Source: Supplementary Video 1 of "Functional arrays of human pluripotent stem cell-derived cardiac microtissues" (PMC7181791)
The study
The authors build a 96-well silicone (PDMS) plate with two elastic microcantilevers in each well. Human pluripotent stem cell-derived cardiomyocytes and cardiac fibroblasts are seeded in collagen to make a small tissue (Cardiac MicroRing, CaMiRi) around the cantilevers. The plate is meant for measuring contractile force, including in drug tests.

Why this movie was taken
It is part of the basic description of the platform, showing one tissue in its well on day 14 of culture. It is transmitted light with no fluorescent marker: the tissue is the dark brown band, and the two pale round structures are the cantilevers, seen end-on. Their tips are angled away from the well centre to anchor the tissue. The view is a single panel; it begins with the whole tissue and ends at higher magnification on one cantilever. No drug is mentioned. The exact cell source and mix for this well, the frame interval and the scale are not given; no clock or scale bar is visible in the first or last frame.

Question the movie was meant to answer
On day 14, do the tissue and the cantilevers move, and if so, in what direction and with what timing?

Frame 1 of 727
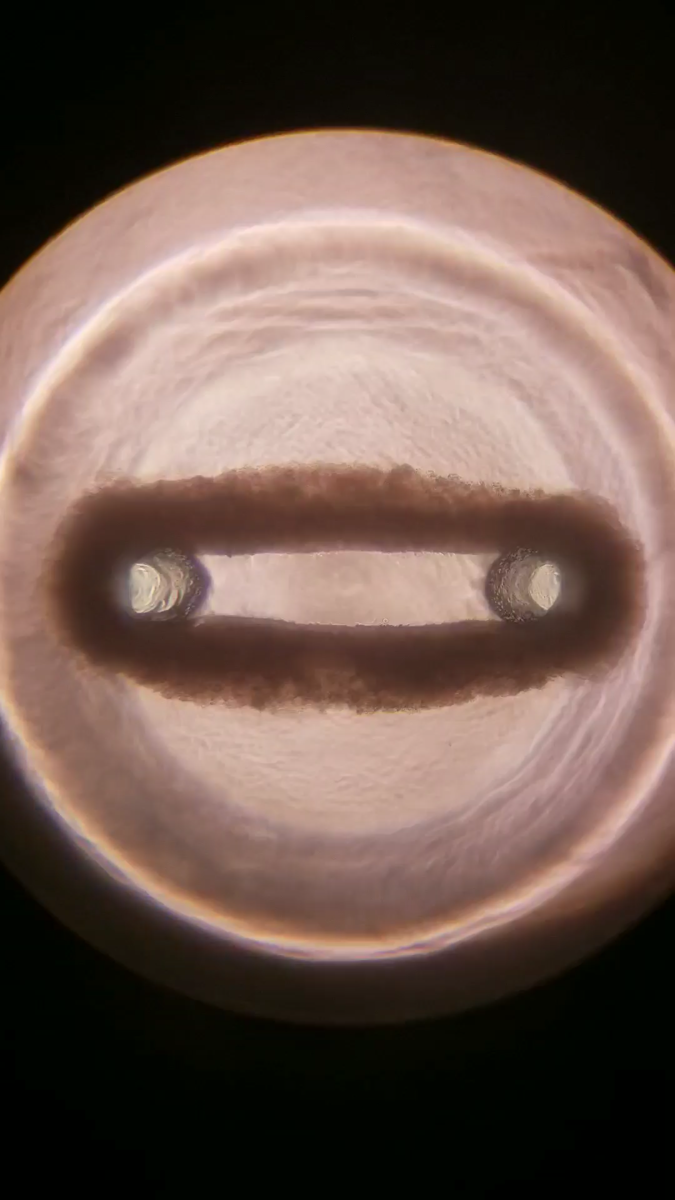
The human cardiomyocytes and cardiac fibroblasts have built a closed, dense ring of collagen-based muscle by day 14, held between two elastic silicone cantilevers. In tissues of this kind, fibroblasts pull on and remodel the collagen, and cells held between fixed ends tend to align along the line of tension. That history probably explains the two compact, nearly parallel limbs and their smooth, taut inner edges, while the rougher outer edge suggests looser cell clusters at the surface. The band is dark because the thick, cell-rich tissue absorbs and scatters the transmitted light. The ring wraps fully around both cantilevers, whose outward-angled tips keep it from slipping off.

In a working ring, pacemaker-like depolarisation spreads through gap junctions, calcium enters and is released from internal stores, and sarcomeres shorten together. The limbs should then draw both cantilevers toward the well centre, and the bent silicone should pull the muscle back to length as calcium is cleared. Cantilever bending therefore reports force once stiffness is known.

The movie asks whether this happens spontaneously, and whether both ends move together. At this moment the tissue is intact and anchored, with no visible break or thinned neck, but one frame cannot show whether it is contracted or relaxed.

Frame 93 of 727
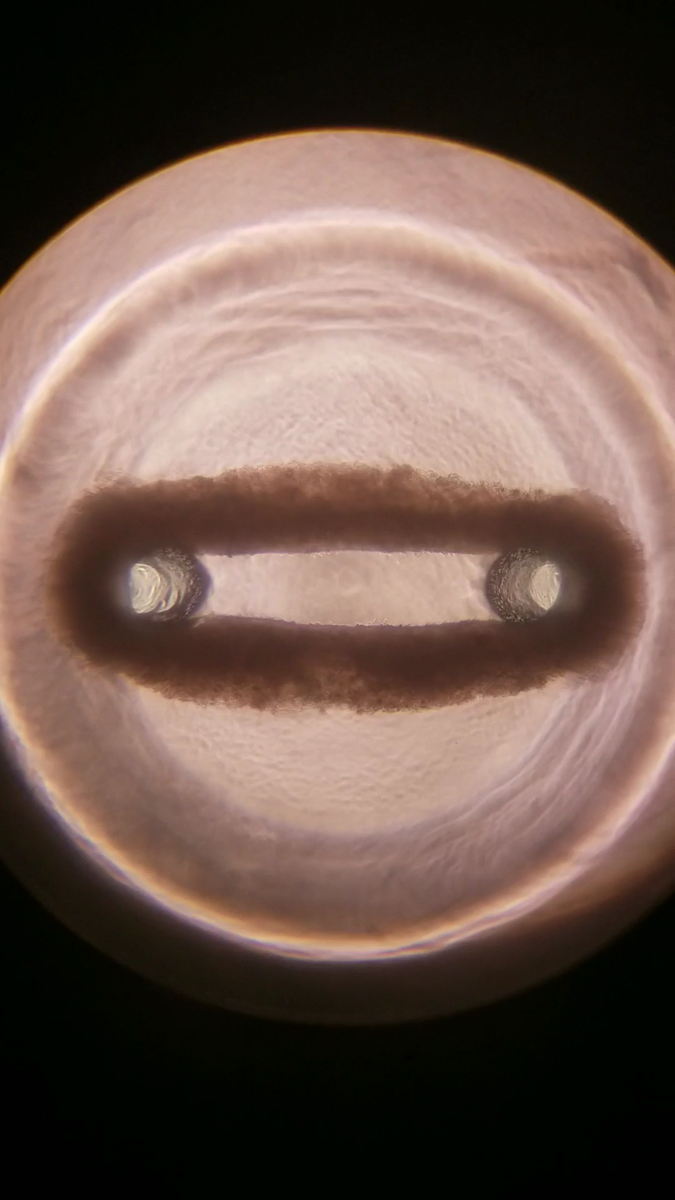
The ring makes one brief contraction and then relaxes fully. It starts near frame 16, and by frame 21 both cantilever tips and the tissue around them reach their innermost position, while the well wall stays put. Because the two ends move in opposite directions by nearly equal amounts, stage drift is excluded, and a shortening of the limbs between them is the better explanation. The distance between the tips falls by about 8%. Half of that is recovered by about frame 27 and essentially all by 33–35. Frame 1 therefore shows the relaxed ring.

The rise takes about five frames and the fall about twice that, which fits near-simultaneous calcium release followed by slower pumping of calcium back into stores and out of the cells, as cross-bridges detach and the bent silicone re-stretches the muscle. The steadier pull of the fibroblasts and collagen probably sets the resting length. The tips hold it without a second beat from about frame 35 to this one, so the pause is real. One beat gives no rate yet; the two ends start and peak within about a frame of each other.

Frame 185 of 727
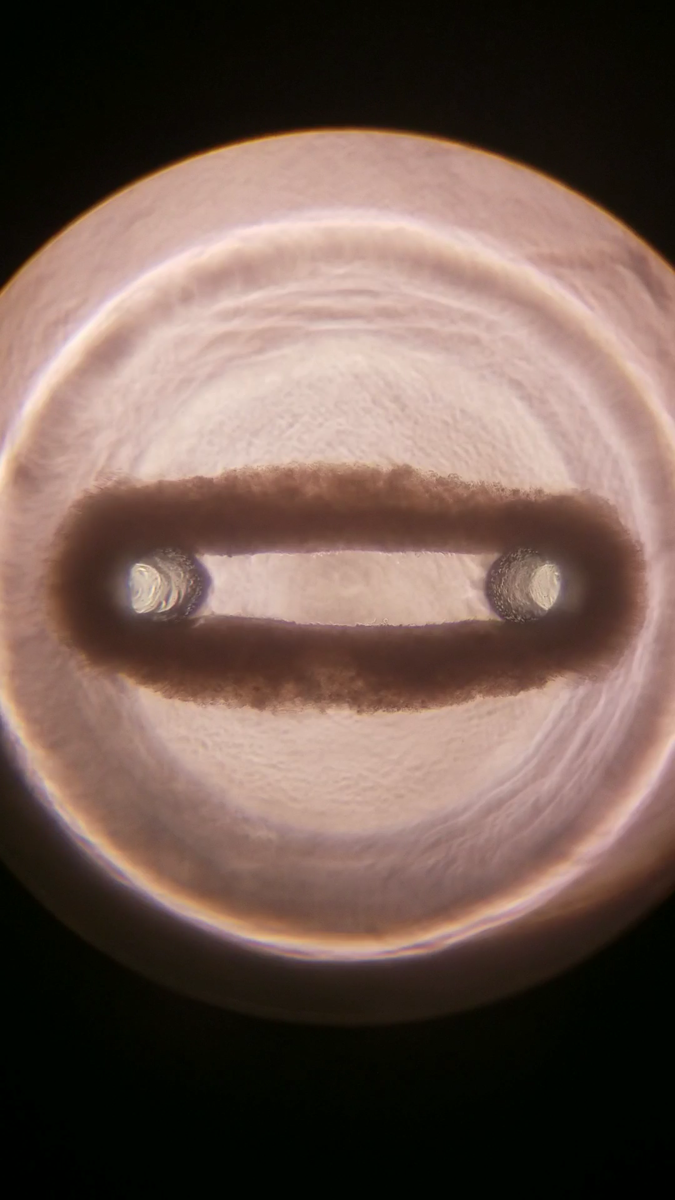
The ring contracts again and relaxes fully, so the earlier inward movement now looks like one beat of a repeating contraction. It begins near frame 114, both cantilever tips and the tissue curved around them are innermost at about 119, and at 124 they are already half way back out, while the well wall stays put. Recovery is essentially complete by about 133, so the whole event lasts some 20 frames, with the same size and time course as the first beat.

Both ends start together and peak within about a frame of each other, so cardiomyocytes along the limbs are probably activated nearly in unison through gap junctions, although a conduction delay shorter than a frame would be missed. One limb also thickens slightly as the ring shortens, as expected of muscle at nearly constant volume. No pacing is mentioned, so the trigger is probably spontaneous; stem cell-derived cardiomyocytes are often immature, with little of the potassium current that stabilises resting voltage (PMC4315032).

The ring returns to the same resting length, with no sign of accumulating tension or slippage. The two contractions start about 98 frames apart, and no beat occurs between them, so this is a true beat interval.

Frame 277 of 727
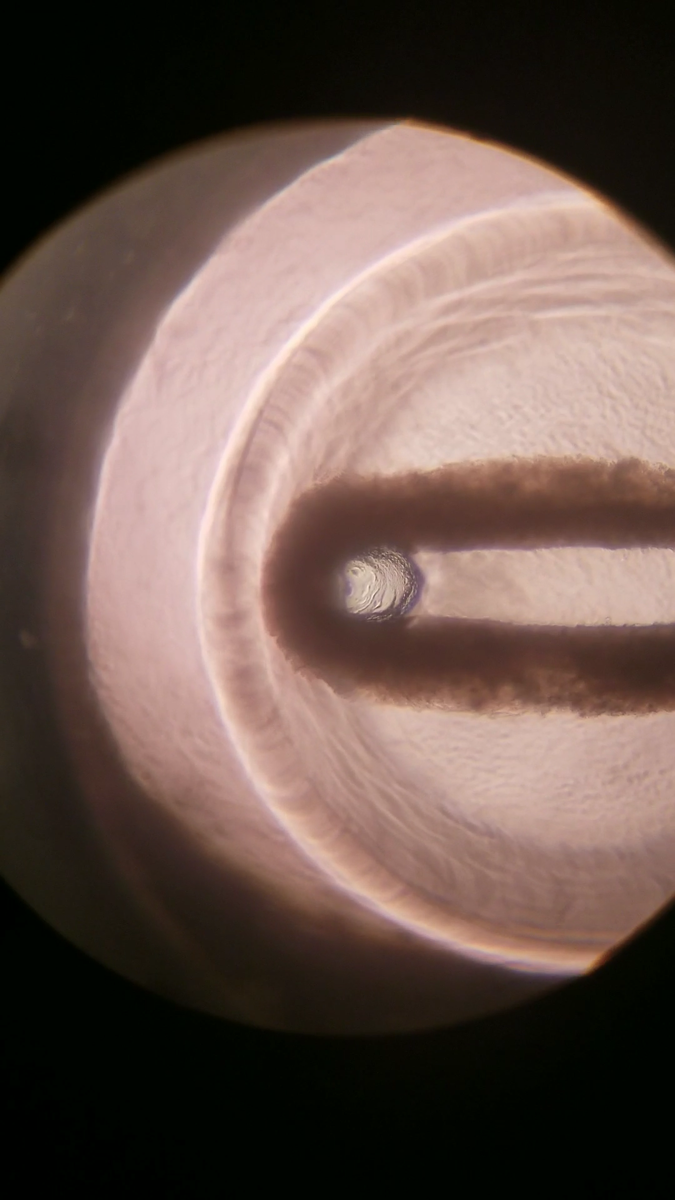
The ring beats a third time, again pulling both ends inward together. The movement starts near frame 210, and both cantilever tips and the tissue around them are innermost at about 215–217. The well wall is still while the tips come in; the field starts to shift at about 217, but the distance between the two tips, which such a shift cannot change, returns to its resting value by about 233. On both cantilevers the outer face of the tip moves well over the distance its inner rim does, so the shaft seems to bend rather than slide, as expected if its base is fixed and sarcomere shortening pulls on the free end.

The beats now begin about 98 and 96 frames apart with none between them, so this is a steady pacemaker-like rhythm so far.

The later large displacement is the whole well being moved in view, not muscle shortening. The visible end keeps about the same position relative to the wall, so it is relaxed. With the opposite cantilever now out of view, synchrony between ends can no longer be judged after about frame 245.

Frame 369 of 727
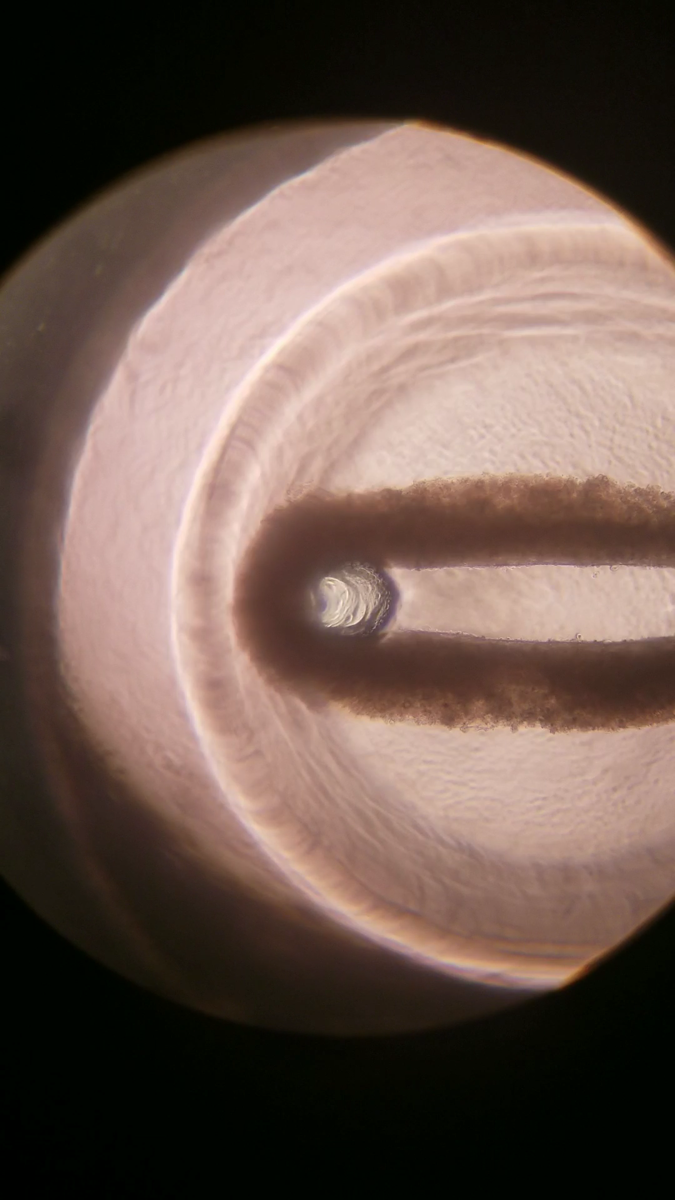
The ring beats a fourth time and relaxes again, and this beat shows both ends being drawn inward even though the well is still being moved in view. From about frame 286 to 291 the near tip and the tissue around it move away from the well wall, while the cantilever's inner rim moves only about half as far; the tip's face also looks clearer, probably because shortening limbs pull the outward-angled shaft more upright. The opposite cantilever edges into view at the peak of the beat. It is gone at frame 369, although the wall is in nearly the same place, so it too must have moved inward.

By about frame 303 the near end is back at its resting distance and stays there to 369, consistent with calcium removal and elastic recoil.

The beats begin 98, 96 and then 76 frames apart, and none lies between them. The last interval is therefore truly shorter, while the beat itself lasts about as long as before. The earlier steady rhythm near 97 frames is broken: pacemaking may vary on its own, or handling the well may have disturbed the tissue while it was being moved.

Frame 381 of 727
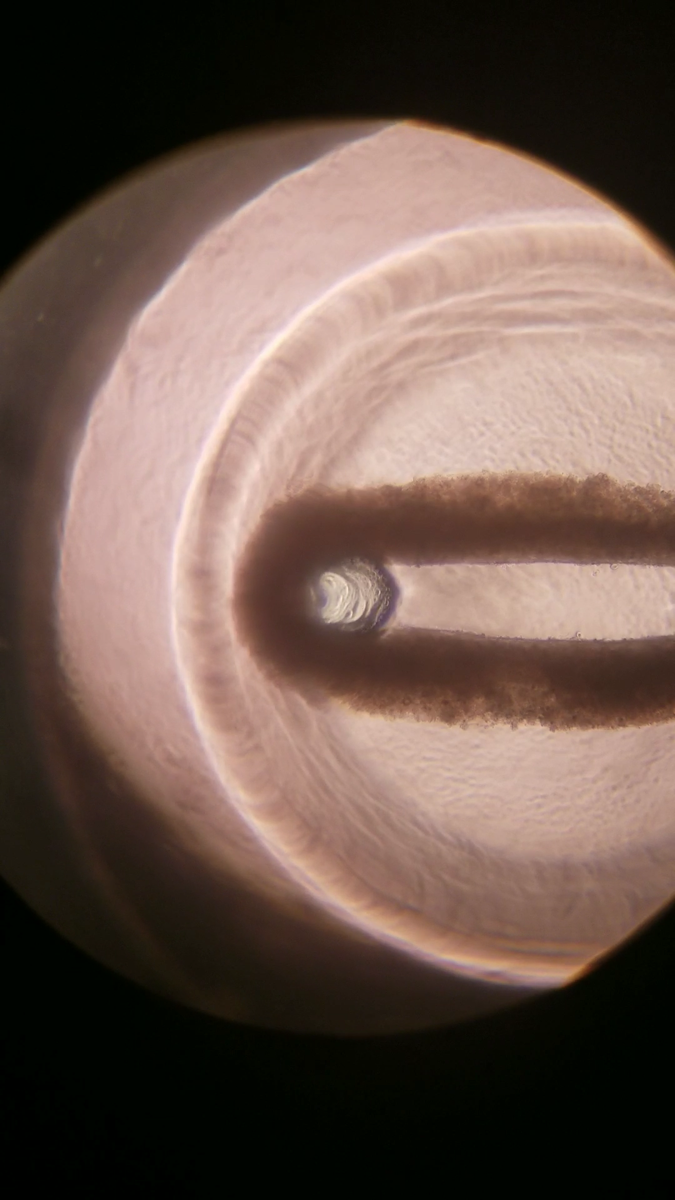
The ring stays relaxed throughout this interval. The visible cantilever tip and the tissue wrapped around it keep their resting distance from the well wall, with no inward pull at any moment. The rest that followed the beat begun near frame 286 is therefore unbroken: about 95 frames have passed since that beat started, nearly as long as the first two intervals and clearly longer than the 76-frame one. The slight displacement at the end runs across the limbs rather than along them, and is probably the well or camera shifting, not shortening.

During such a pause, cytosolic calcium is probably low and few cross-bridges are attached, while pacemaker-like cells drift slowly back toward threshold. The limbs nevertheless remain straight and close-fitting around the cantilever, consistent with a steady passive tension from collagen and fibroblasts balancing the silicone. The long pause shows that the short interval before it was not a lasting change to a faster rhythm, so pacemaking is somewhat irregular. The opposite end is out of view.

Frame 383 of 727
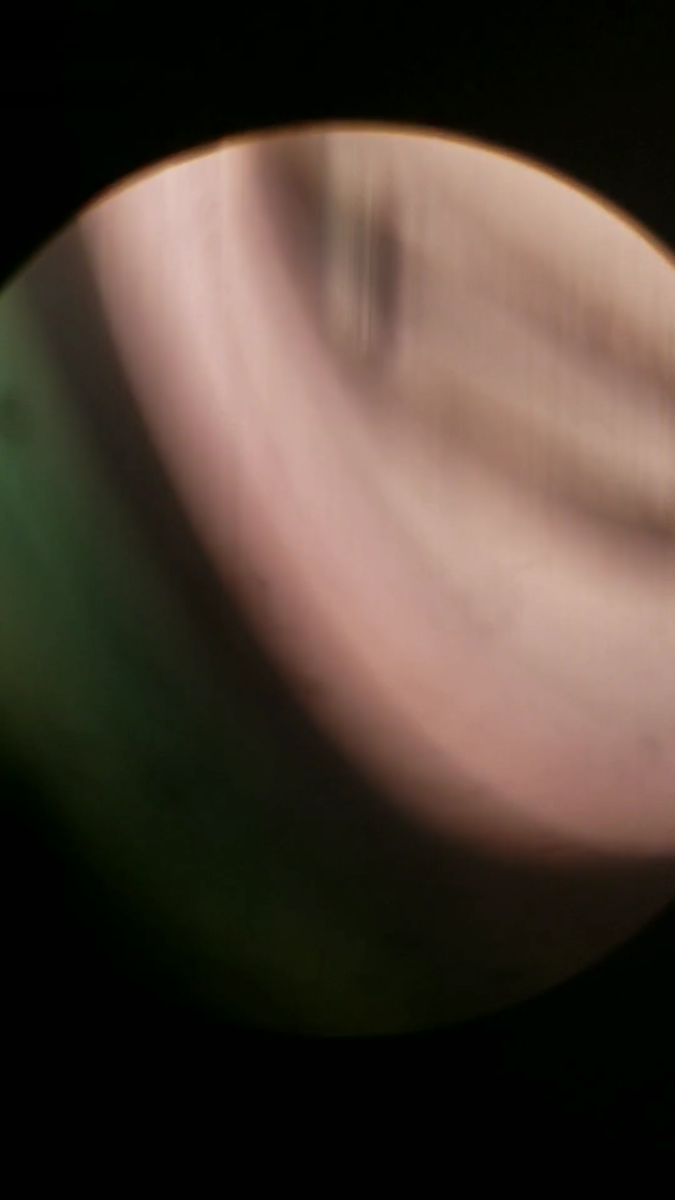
The ring's contractile state cannot be read at this moment, because the whole well is displaced and blurred. The well wall, cantilever and both limbs have all shifted together within two frames, so this is the well being moved or the optics being changed, probably for the later higher-magnification view, and not a heartbeat-like shortening. In the earlier beats the tips moved relative to a still wall, and that reference is lost here.

The limbs can still be made out as two dark bands running from the cantilever, so nothing suggests that the tissue has torn or slipped off, though fine damage would be hidden. The cardiomyocytes may be continuing their pacemaker cycle unseen. The quiet phase noted just before therefore has no known end, and if the recording was cut here, frame counts across this point cannot be used as beat intervals.

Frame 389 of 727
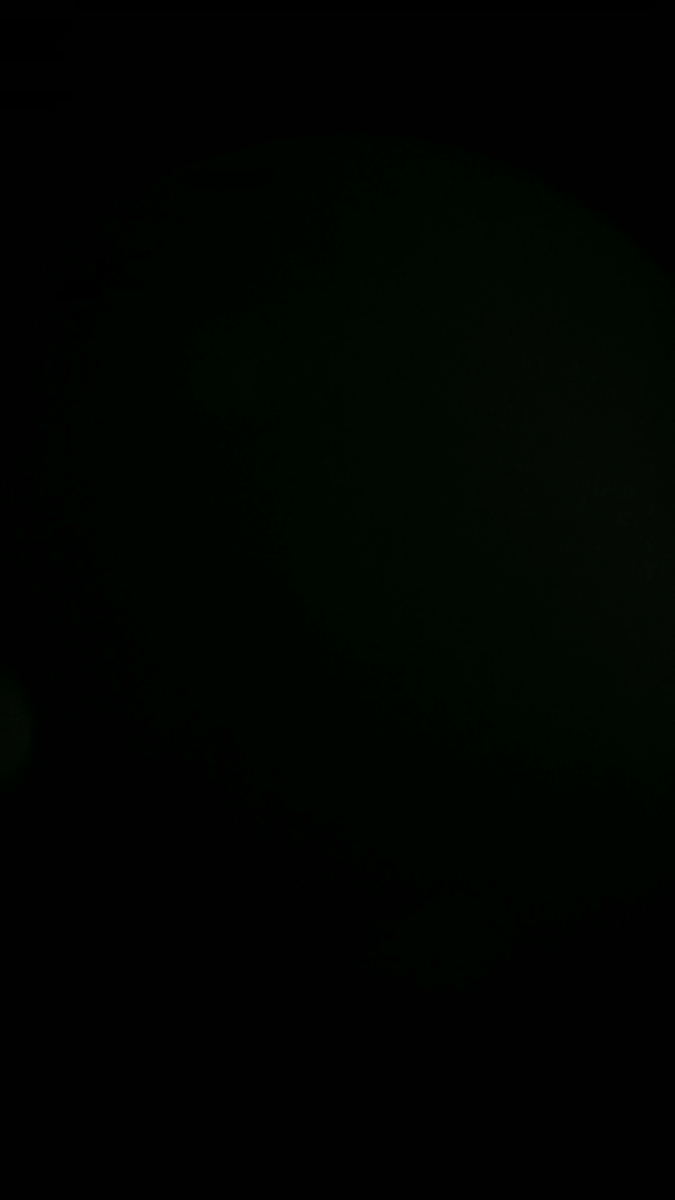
The ring cannot be followed here: transmitted light almost disappears within two frames of the last blurred view, and even the brightened image shows only a diffuse glow with no recognisable limb, cantilever or well wall. The light path has probably been interrupted while the objective is changed, which strengthens the earlier suspicion of a change of optics and says nothing about the muscle's health or contractile state.

The cardiomyocytes are probably still cycling, because spontaneous depolarisation and calcium release do not depend on the viewing light, but no beat or pause can be credited to them from these frames. The last beat began about 103 frames ago, and the earlier ones followed each other after 76 to 98 frames, so a beat is probably due and may be falling unseen in this dark spell. When the tissue reappears, its resting position has to be established afresh before any new displacement can be read as shortening.

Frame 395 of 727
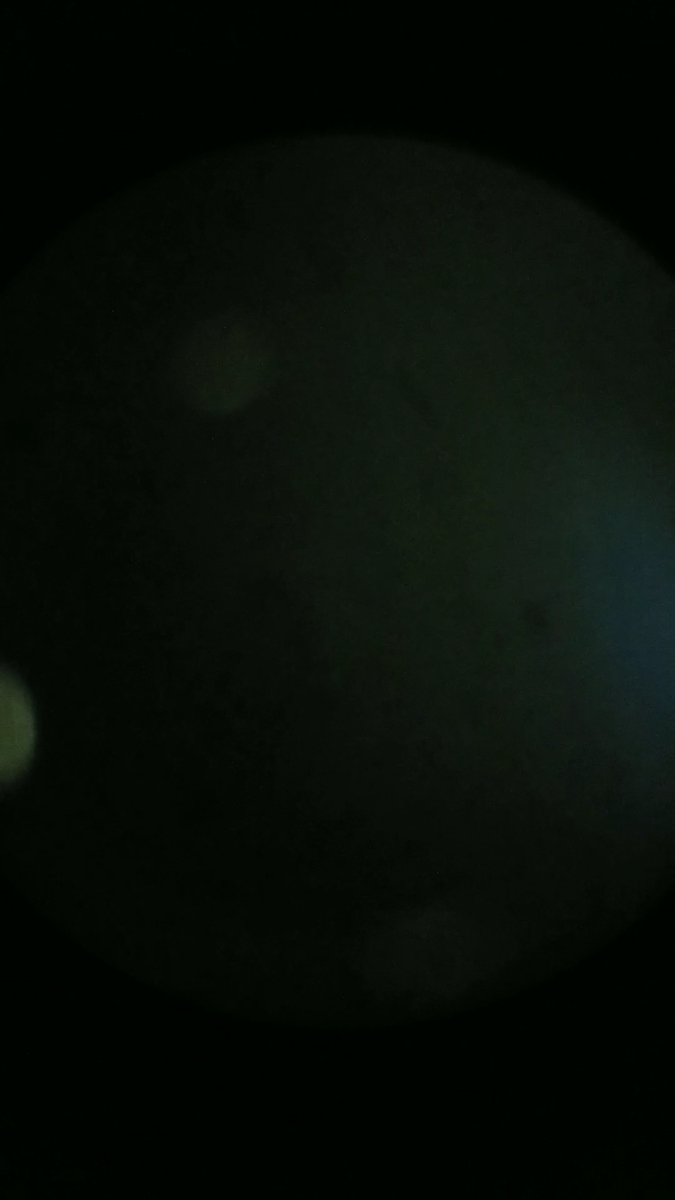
The ring is still out of sight, so its cardiomyocytes cannot be shown to contract, rest or pause in this interval. Brightness rises steadily over six frames, but no dark limb or well wall emerges; this is probably the camera adjusting to stray light while the objective is between positions, not the tissue thinning or letting more light through. The pale round patches should not be taken for cantilevers: no muscle wraps around them, and they keep their positions while they brighten. Their stillness therefore says nothing about whether the ring is relaxed.

Changing the optics should leave the cells' membrane currents, calcium stores and tension against the silicone essentially untouched, so spontaneous beating is probably continuing. About 109 frames have now passed since the start of the last visible beat, more than any interval seen so far, so a beat has probably gone by unseen.

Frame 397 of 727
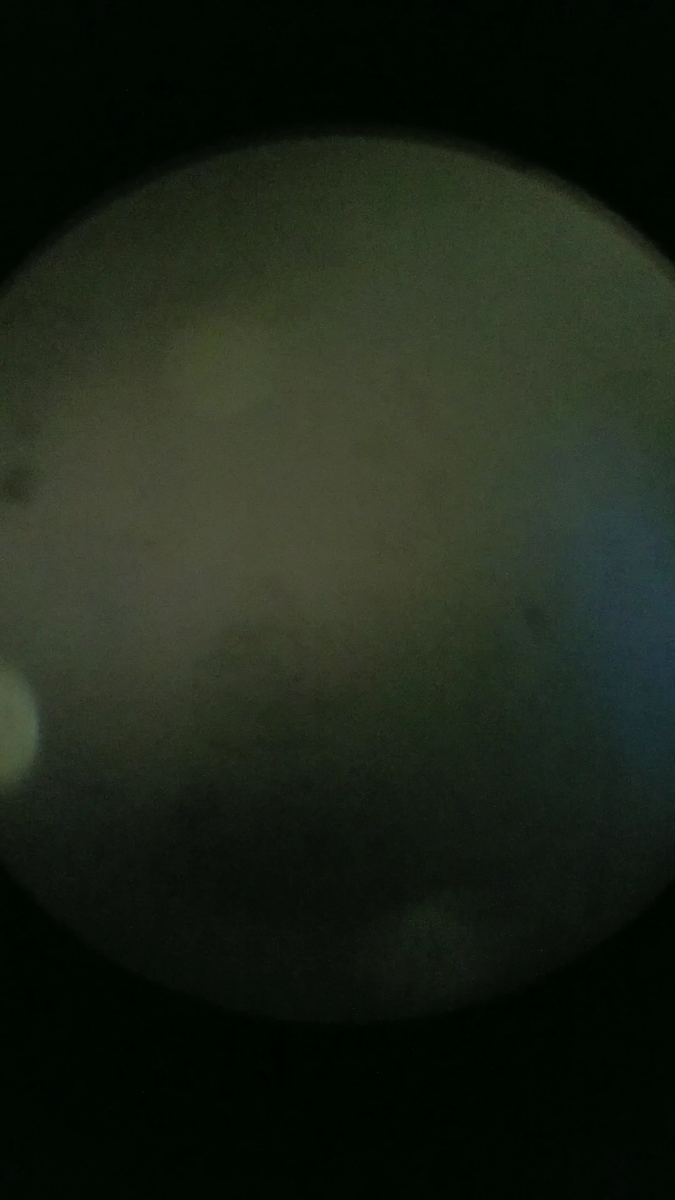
The ring's contractile state still cannot be read, although light is now coming back through the optics. Within a frame or two a broad glow fills much of the view, far faster than the earlier slow brightening, probably because the new objective is swinging into the light path. The dark area across one side could be the defocused tissue or simply the edge of the incoming lens; with no limb, inner edge or cantilever resolved, it should not be read as muscle. The pale patches stay in place while the light around them changes, which supports the earlier view that they are reflections and not cantilevers.

Nothing here suggests any change in the cardiomyocytes. Their calcium cycling and the ring's passive tension are probably continuing, but any beat in this gap would go unseen.

